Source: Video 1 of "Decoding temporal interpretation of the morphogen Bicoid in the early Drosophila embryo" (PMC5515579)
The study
The authors fuse the light-responsive protein CRY2 and mCherry to the transcription factor Bicoid (Bcd), to make Bcd-dependent transcription controllable by blue light in living Drosophila embryos, and ask when Bcd input is needed.

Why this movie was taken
It belongs to the characterisation of the tool. Transcription of the Bcd target gene hunchback (hb) is followed with an hb>MS2 reporter: GFP-tagged coat protein (MCP::GFP) binds nascent MS2 transcripts, so sites of active transcription appear as bright dots over a general GFP background. Rows, top to bottom: Control (endogenous bcd only); CRY2low, Bcd+; CRY2high, Bcd+ (lower or higher maternal CRY2::mCh::Bcd added to wild-type bcd). Left column, raw data; right column, the same embryos with segmented MS2 dots marked in green. Spinning-disc maximum projections of 35 planes 3 µm apart, under 488 nm light, every 40 s through nuclear cycles 13 and 14; printed clock 0 to 63 min. No scale bar or axis labels.

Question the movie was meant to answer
Where and when is hb transcribed in each embryo, and does this differ between the three genotypes under blue light?

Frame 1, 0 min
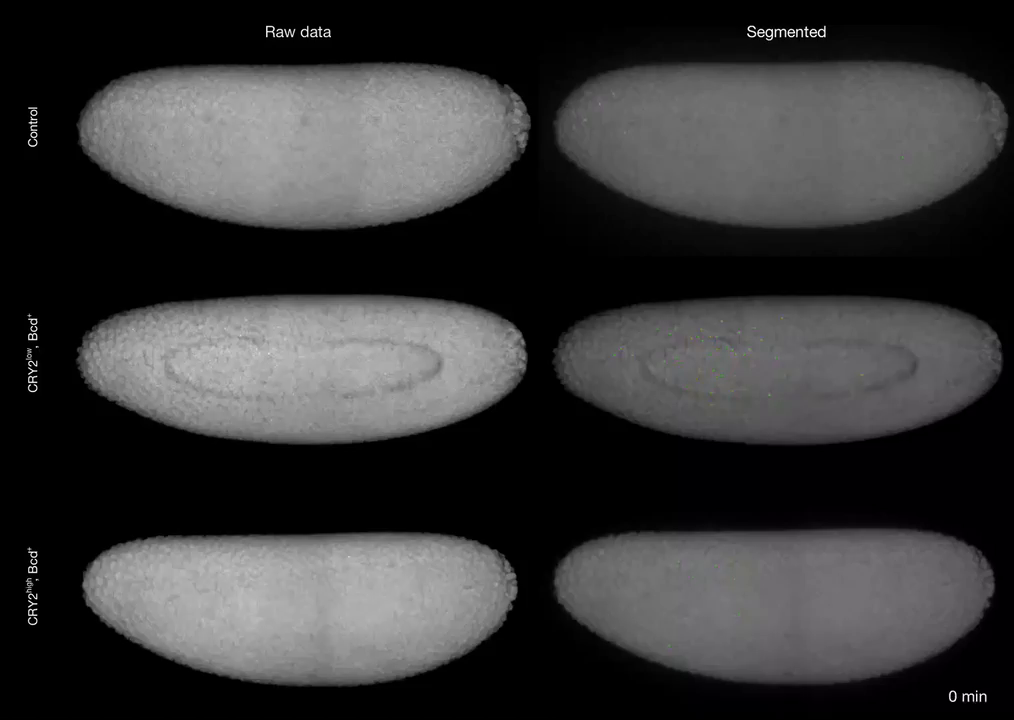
Each of these three embryos is a syncytium: thousands of nuclei share one cytoplasm beneath the surface, so maternal Bicoid can spread from the anterior pole as a gradient and enter them. The rounded pole cells bulging from the right-hand end, clearest in the control, mark the posterior, so anterior lies left. In wild-type embryos, Bcd activates hb across roughly the anterior half; transcription stops at each mitosis and restarts in the next interphase. MCP::GFP supplies the diffuse glow and collects on nascent MS2 RNA, so a dot reports polymerases active at the reporter locus, not Hb protein.

The experiment tests whether CRY2-tagged Bcd, held under blue light by the 488 nm imaging itself, alters this output although endogenous Bcd is present. If illuminated fusion is inactive but still occupies hb sites, it could interfere in a dose-dependent way.

Now hb is barely transcribed in the control and CRY2high embryos, which show only scattered marks, some possibly false detections. The CRY2low embryo already has sparse dots, mostly in its anterior half, where Bcd input is expected. With nuclear cycle 13 just starting, this lead probably reflects slightly different staging, and possibly the surface in view, so it is not yet evidence of a genotype effect.

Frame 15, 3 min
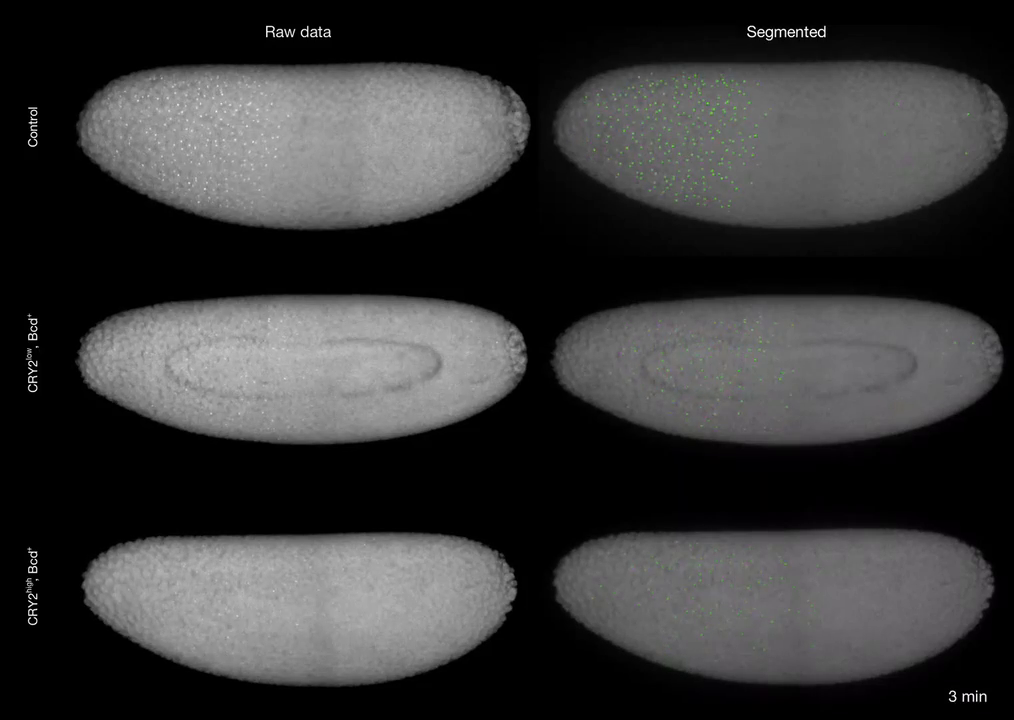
The control embryo has switched hb on across its Bcd-rich anterior. The first sites appear nearer the anterior pole at about 1 min, and by 3 min bright dots fill the domain back to a fairly sharp edge just short of mid-embryo, although a join between image tiles just behind that edge lowers contrast and may sharpen it. Such speed fits polymerases loading soon after nuclei re-form from mitosis. The anterior lead could reflect higher Bcd there or nuclei leaving mitosis earlier, which these frames cannot separate.

Both CRY2 embryos also activate hb in roughly the anterior half, so endogenous Bcd still gets through. Their dots are fewer and much dimmer, implying fewer nascent transcripts per locus; CRY2low's clearest lie toward the posterior part of its domain, and CRY2high's are faintest. This ordering suits dose-dependent interference by illuminated fusion, but staging and single embryos per genotype leave it provisional. CRY2low's early marks never became strong sites, so its apparent head start may have been largely weak or false detections.

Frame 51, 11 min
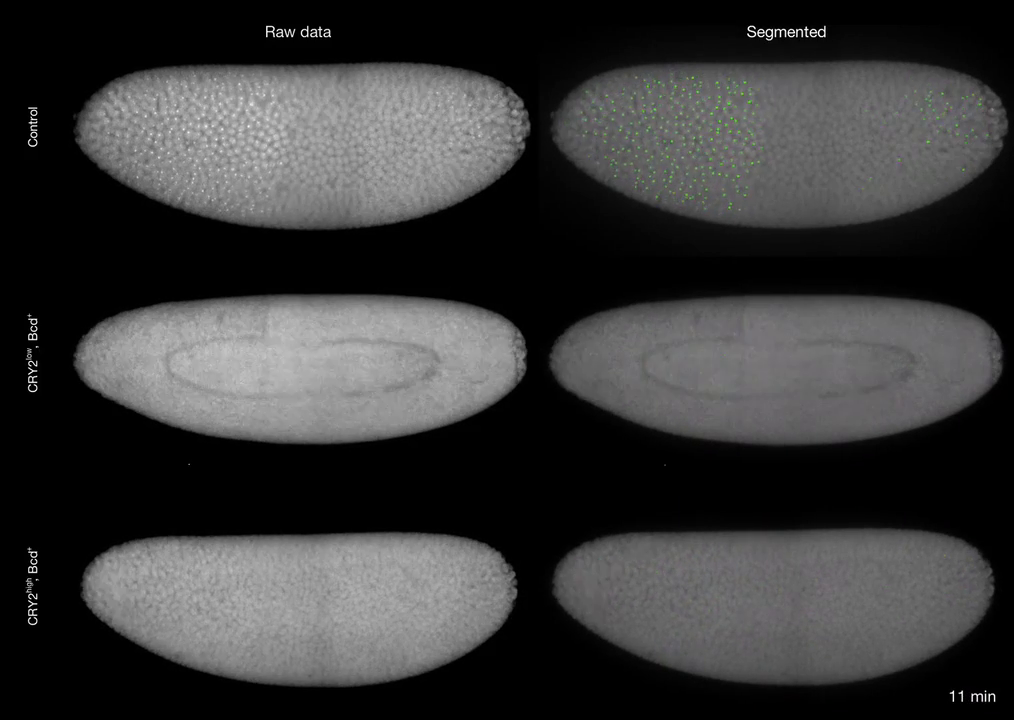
The CRY2 embryos shut hb off within the same interphase, while the control keeps transcribing. CRY2high's faint sites peak before 3 min, halve by about 4 to 5 min and are almost gone by 6 to 7 min; CRY2low's peak near 4 min, halve by about 6 and are almost gone by 8. Nuclei remain distinct in both during these losses, so nuclear dispersal did not cause them. Illuminated CRY2::mCh::Bcd probably blocks new initiation even with endogenous Bcd present, consistent with a later description of this kind of fusion as a light-inducible dominant negative (PMC9019726); polymerases already loaded then finish and leave, which would explain a fade over a few minutes. My earlier remark that endogenous Bcd gets through therefore holds only briefly.

By 11 min CRY2low nuclei lose their contrast with the cytoplasm, probably as nuclear MCP::GFP disperses on entry into mitosis 13, so its loss preceded mitosis by only a few minutes. Control and CRY2high nuclei are still defined.

The control holds its mid-embryo edge, and from about 6 min sites accumulate near the posterior, just ahead of the pole cells; CRY2low shows a few there briefly. The wild-type posterior hb domain depends on terminal patterning rather than Bcd but is usually described in cycle 14, and some hb MS2 reporters fire posteriorly through Zelda sites in the MS2 cassette (PMC6221364), so the source of these early sites is uncertain.

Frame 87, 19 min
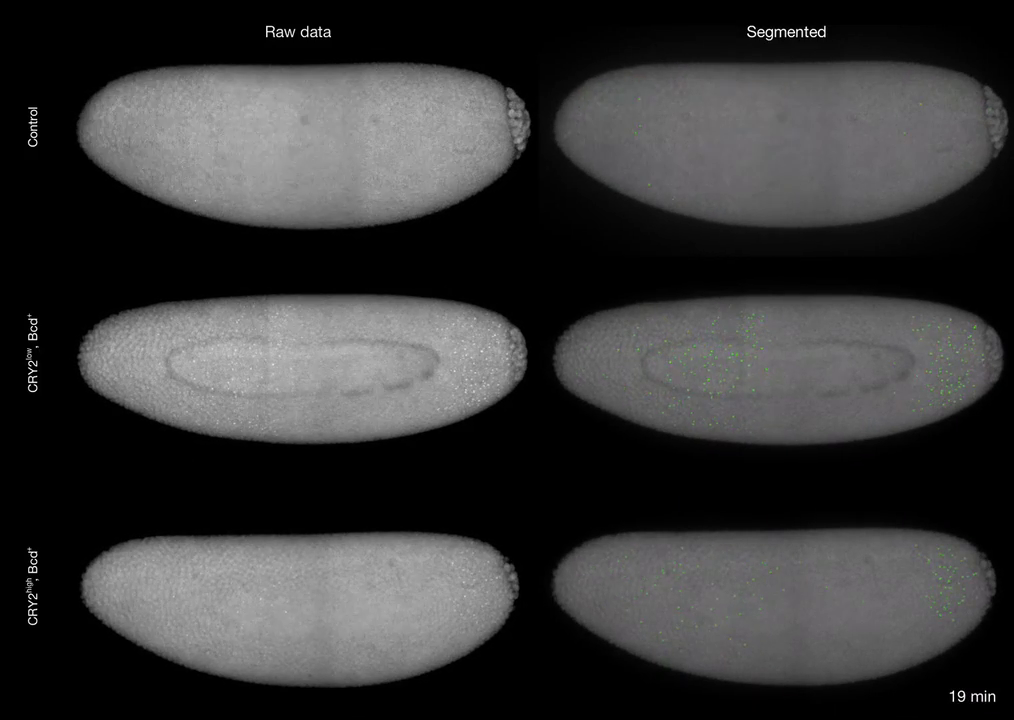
All three embryos have now passed through mitosis 13 or nearly so, and hb restarts as each enters cycle 14. Nuclei dissolve by about 11 min in CRY2low, 13 min in CRY2high and 17 min in the control, whose mid and posterior regions go before the anterior. The control's sites fade from about 12 min, as its nuclei become sharpest. At 19 min its small new nuclei are only emerging near the poles, with a few sites, so its near silence reflects staging.

This revises my last note. CRY2low's fade also coincided with the sharpening of its nuclei, so it is probably largely ordinary pre-mitotic shutdown in an embryo that reached mitosis about 6 min sooner. CRY2high lost half its sites about 3 min before its nuclei sharpened and 8 min before they dissolved, which is harder to explain that way; in other work hb transcription before cycle 14 can persist until mitosis (PMC3639989).

CRY2low re-forms nuclei by about 14 min and regains anterior sites, densest toward the rear of the domain, then posterior ones from about 16 min. CRY2high gains scattered faint anterior sites and posterior sites together from about 17 min. By 19 min each domain holds about 30, packed together in the posterior but thinly spread over the anterior. Its reporter and polymerases therefore work, and the anterior shortfall suggests a deficit in Bcd-driven hb.

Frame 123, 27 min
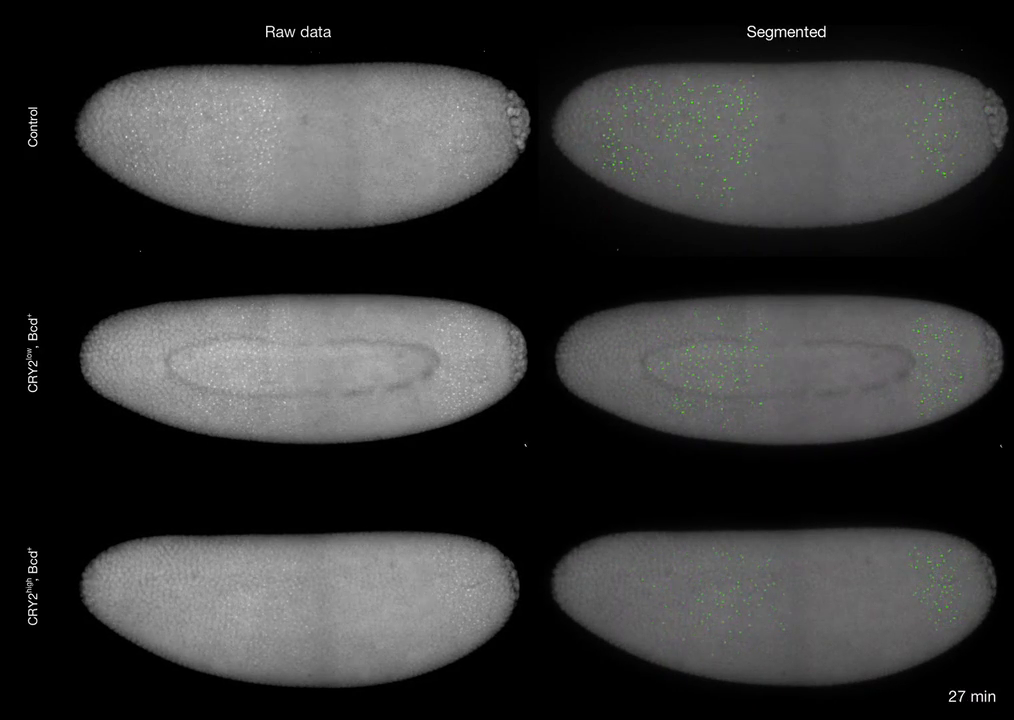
The control embryo restarts hb in cycle 14 as its nuclei re-form, which confirms that its earlier silence was staging. Sites appear in the anterior at about 20 min and fill back to the edge just short of mid-embryo by 22 to 23 min. Posterior sites follow within about a minute but build up more slowly, and are still increasing at 27 min. CRY2high shows the opposite balance: its posterior domain is nearly full, with almost 60 sites, by 21 min, while its anterior builds slowly to fewer than 80 at 27 min, about a third of the control's peak of about 230. A normal posterior count beside a depleted anterior favours a deficit in Bcd-driven transcription.

The block is incomplete. CRY2low reaches about 100 anterior sites, about as bright as the control's, so its loci fire strongly when they fire. CRY2high's dots are dim in both domains, so their faintness may be optical rather than a Bcd effect. In both CRY2 embryos sites lie mainly in the rear of the anterior half, leaving the anterior-most quarter nearly silent, whereas control sites reach closer to the pole. Interference may be strongest where the fusion is most concentrated, though terminal signalling also dampens Bcd output near the anterior tip.

CRY2low's posterior domain withdraws from the pole into a broad band; in other work Huckebein repression shifts this border forward (PMC2760955).

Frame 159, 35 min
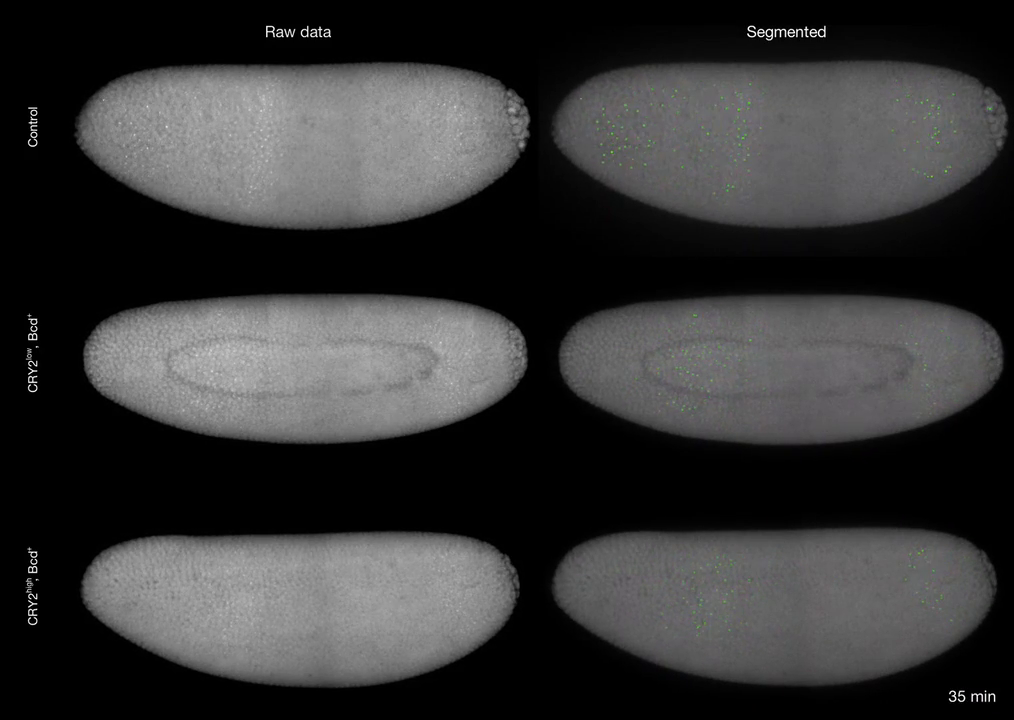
The control embryo is trading broad hb expression for a more restricted pattern. Its nuclei remain in interphase 14, so mitosis cannot explain the loss. The domain stays fairly well filled until about 30 min, then thins from its middle, and by 35 min sites cluster near the anterior pole and in a narrow band at the mid-embryo edge. In other work, nascent Bcd-driven transcripts fall within minutes of entering interphase 14, and a parasegment 4 stripe that does not need Bcd directly then takes over near the same boundary (PMC3639989). This control declines more slowly, halving about 13 min after its restart. If the reporter carries the stripe enhancer, the band may be its onset, though it lies just in front of the tile join.

Both CRY2 embryos also lose sites but keep some in the middle of the anterior half, with no comparable anterior cluster or edge band. CRY2low's detectable domain thins mainly at its posterior margin, perhaps because weak Bcd-driven output fails first where Bcd is scarce. CRY2high's narrows from both sides, which that idea does not explain; weak sites may simply escape segmentation.

The control's posterior domain grows until about 30 min and then declines, while those of the CRY2 embryos fall throughout, most strongly in CRY2low. Some late silencing is therefore normal developmental timing, not CRY2 interference.

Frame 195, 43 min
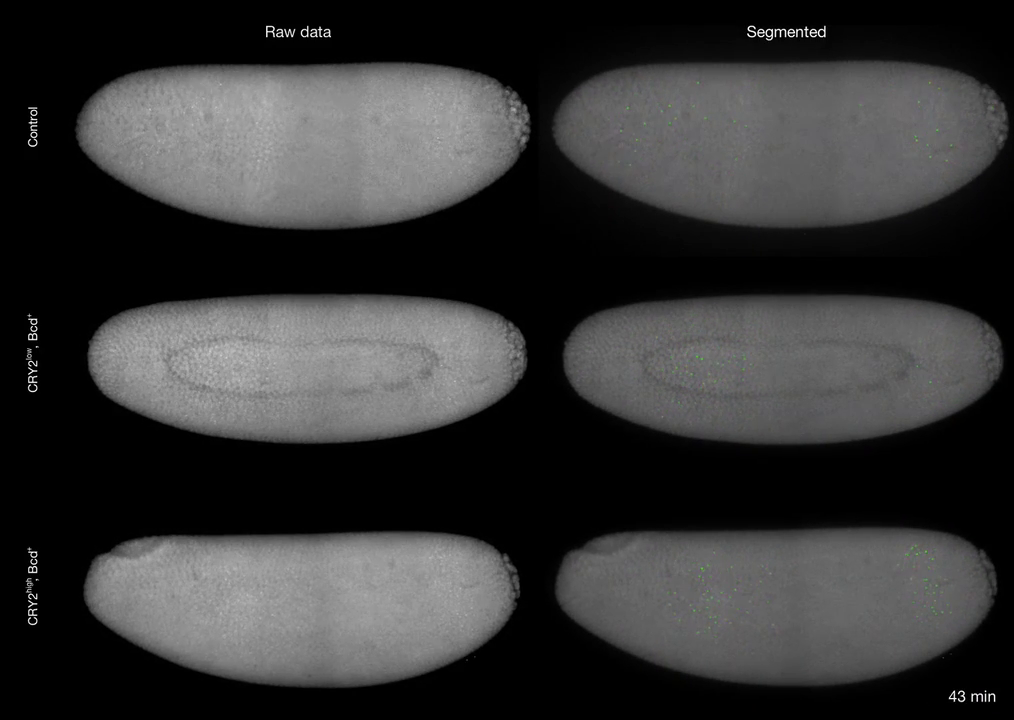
The control embryo now shuts down most of its hb output while still in interphase 14. Its anterior cluster and mid-embryo band thin to scattered sites by about 39 to 40 min, and by 43 min fewer than 20 anterior sites and about 10 in its posterior domain remain. The band therefore looks more like a residue of early Bcd-driven activity than the stripe-enhancer onset I suggested.

CRY2high behaves differently. It keeps nearly 50 faint sites toward the rear of the anterior half, and its posterior domain partly recovers, from about 12 sites at 35 min to over 20, so that domain's decline was not sustained in all three embryos. It now has more detected sites than the control, which argues against simple permanent blockade. CRY2low keeps close to 30 anterior sites, also somewhat more than the control although it entered cycle 14 earlier, while its posterior domain is almost silent. Delayed shutdown or weaker feedback from gap proteins could explain the persistence in both, as could a difference in pace between embryos.

CRY2high's surface also caves in near the anterior pole from about 40 min, where gaps between nuclei had appeared. That is only about 24 min into its cycle 14, which seems early for gastrulation, so local damage or faulty cellularisation is likelier; altered anterior fate remains possible.

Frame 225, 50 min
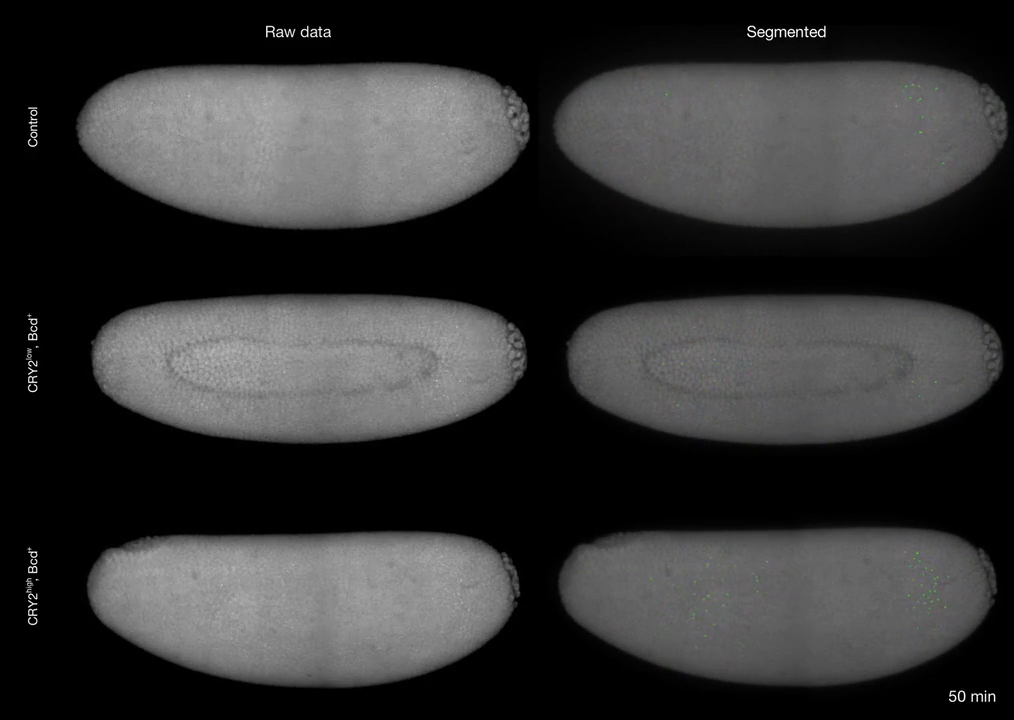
CRY2high's remaining hb activity now splits by domain: anterior sites dwindle to a loose patch toward the rear of the anterior half, while the posterior domain stays well populated, just forward of the pole cells. This supports delayed shutdown of the Bcd-driven component, as raised earlier, rather than a general failure to silence the locus. Posterior transcription probably persists because it depends on terminal-gap inputs instead of Bcd.

The control's anterior is now almost silent, with a small group of sites left in its posterior domain, mostly on one side. CRY2low has only a few weak sites. The late anterior silence is therefore normal in timing, and CRY2low shows no sustained late excess, so CRY2high's surplus could still be individual staging.

CRY2high's anterior hollow persists, then becomes shallower from about 46 min. It may be partly closing or rolling out of view, but this does not look like a deepening gastrulation furrow, so local damage remains likelier.

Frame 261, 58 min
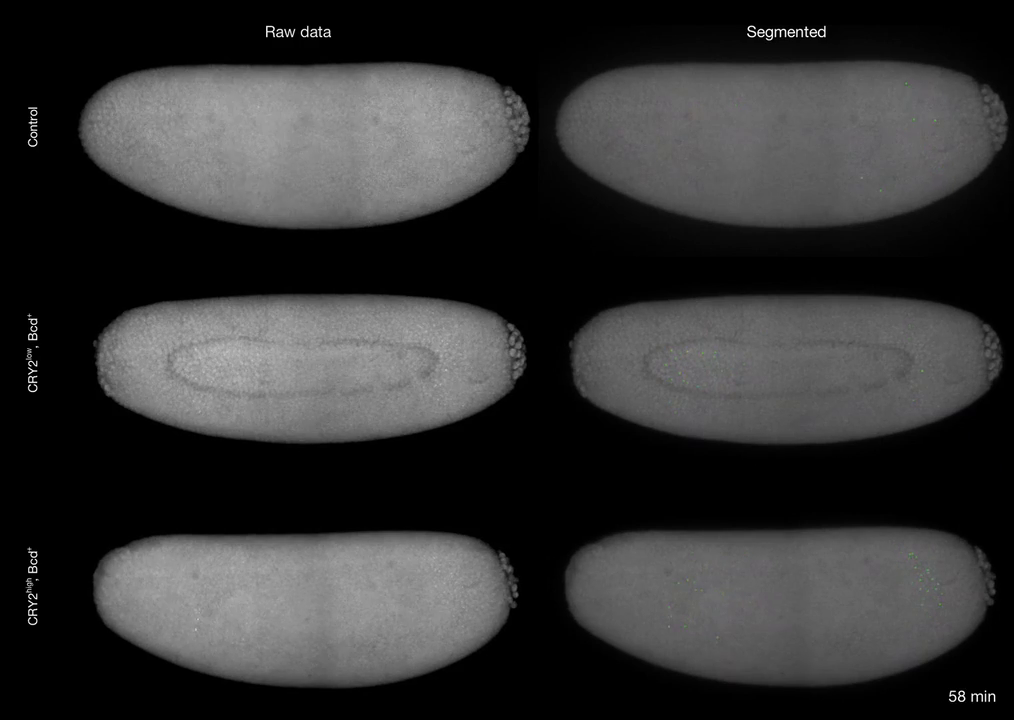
The embryos now show mostly late, residual hb transcription, but CRY2low briefly revives. From a handful of anterior sites at 50 min it gains about a dozen by 55 to 56 min, most in a narrow transverse band at about a quarter of its length, with a few more in its posterior domain, and this sparse band is still there at 58 min. The control has nothing comparable and keeps only about five detections, toward its posterior. The band could be late stripe-like activity displaced forward by weakened Bcd input, but with so few sites that is a guess.

CRY2high still transcribes most in its posterior domain, although its sites there fall from over 20 at 50 min to about 10, drawn into a narrow band. Its anterior patch thins to a few sites. A short row of much brighter specks appears there at 58 min in a single time point, so it is not evidence of renewed transcription.

CRY2high's anterior hollow becomes progressively shallower and is almost gone by 58 min, leaving a slightly uneven surface. That supports a transient local defect over gastrulation, though rotation could hide some of it. In both CRY2 embryos the anterior end draws back slightly, and rounded protrusions appear at CRY2low's pole, possibly from abnormal cellularisation or light stress. No gastrulation furrow is evident.

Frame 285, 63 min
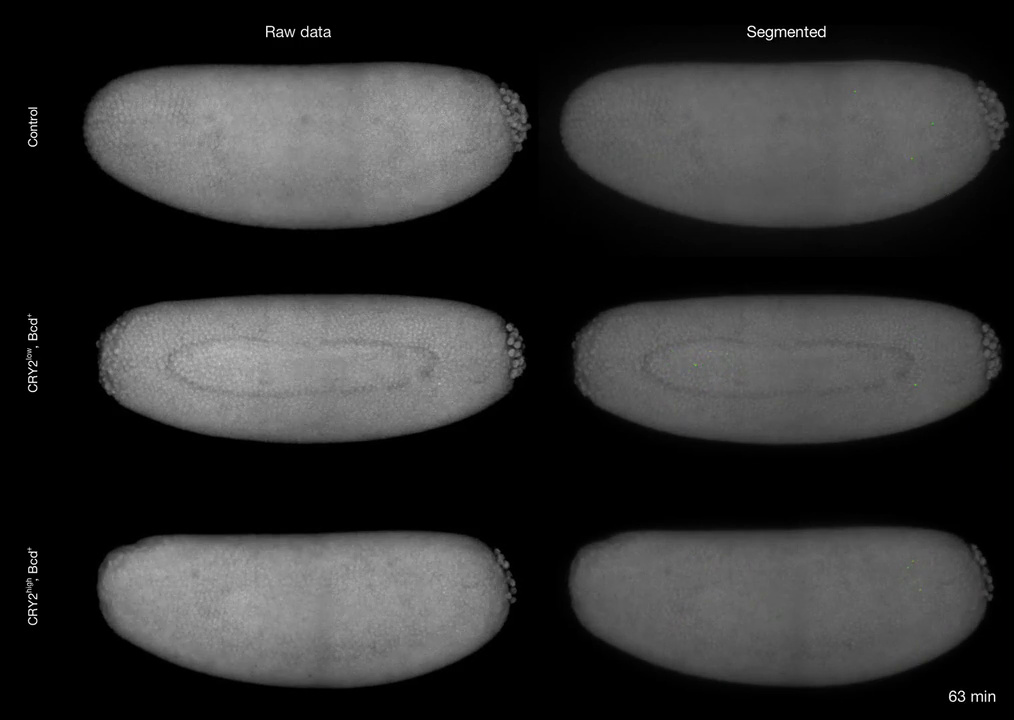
All three embryos end the movie with hb almost silent. CRY2high's posterior band, about 10 sites at 58 min, lasts until about 61 min and then falls to a few weak sites, and its last anterior sites disappear by about 60 min. Its late surplus was therefore delayed shutdown, not a failure to silence the locus. CRY2low's sparse band at a quarter of its length also dwindles to a few sites, so it was not a lasting stripe, and the control keeps only isolated detections. Because the nuclei or new cells remain distinct, this looks like interphase repression, probably by late gap-gene inputs, rather than mitosis.

The control's anterior cells become coarser and better outlined, and its anterior end now draws back too, by about 1% of the embryo's length, so some retraction is probably normal late cellularisation or the approach to gastrulation. The CRY2 embryos retract earlier and further: CRY2low from about 30 min by about 4%, and CRY2high from about 46 min by about 3%. CRY2low's lead in the cell cycle is too short to explain this fully. CRY2low's rounded anterior protrusions and CRY2high's uneven anterior also remain unmatched in the control.

The genotypes therefore differ mainly in early Bcd-driven anterior transcription, with one embryo each.

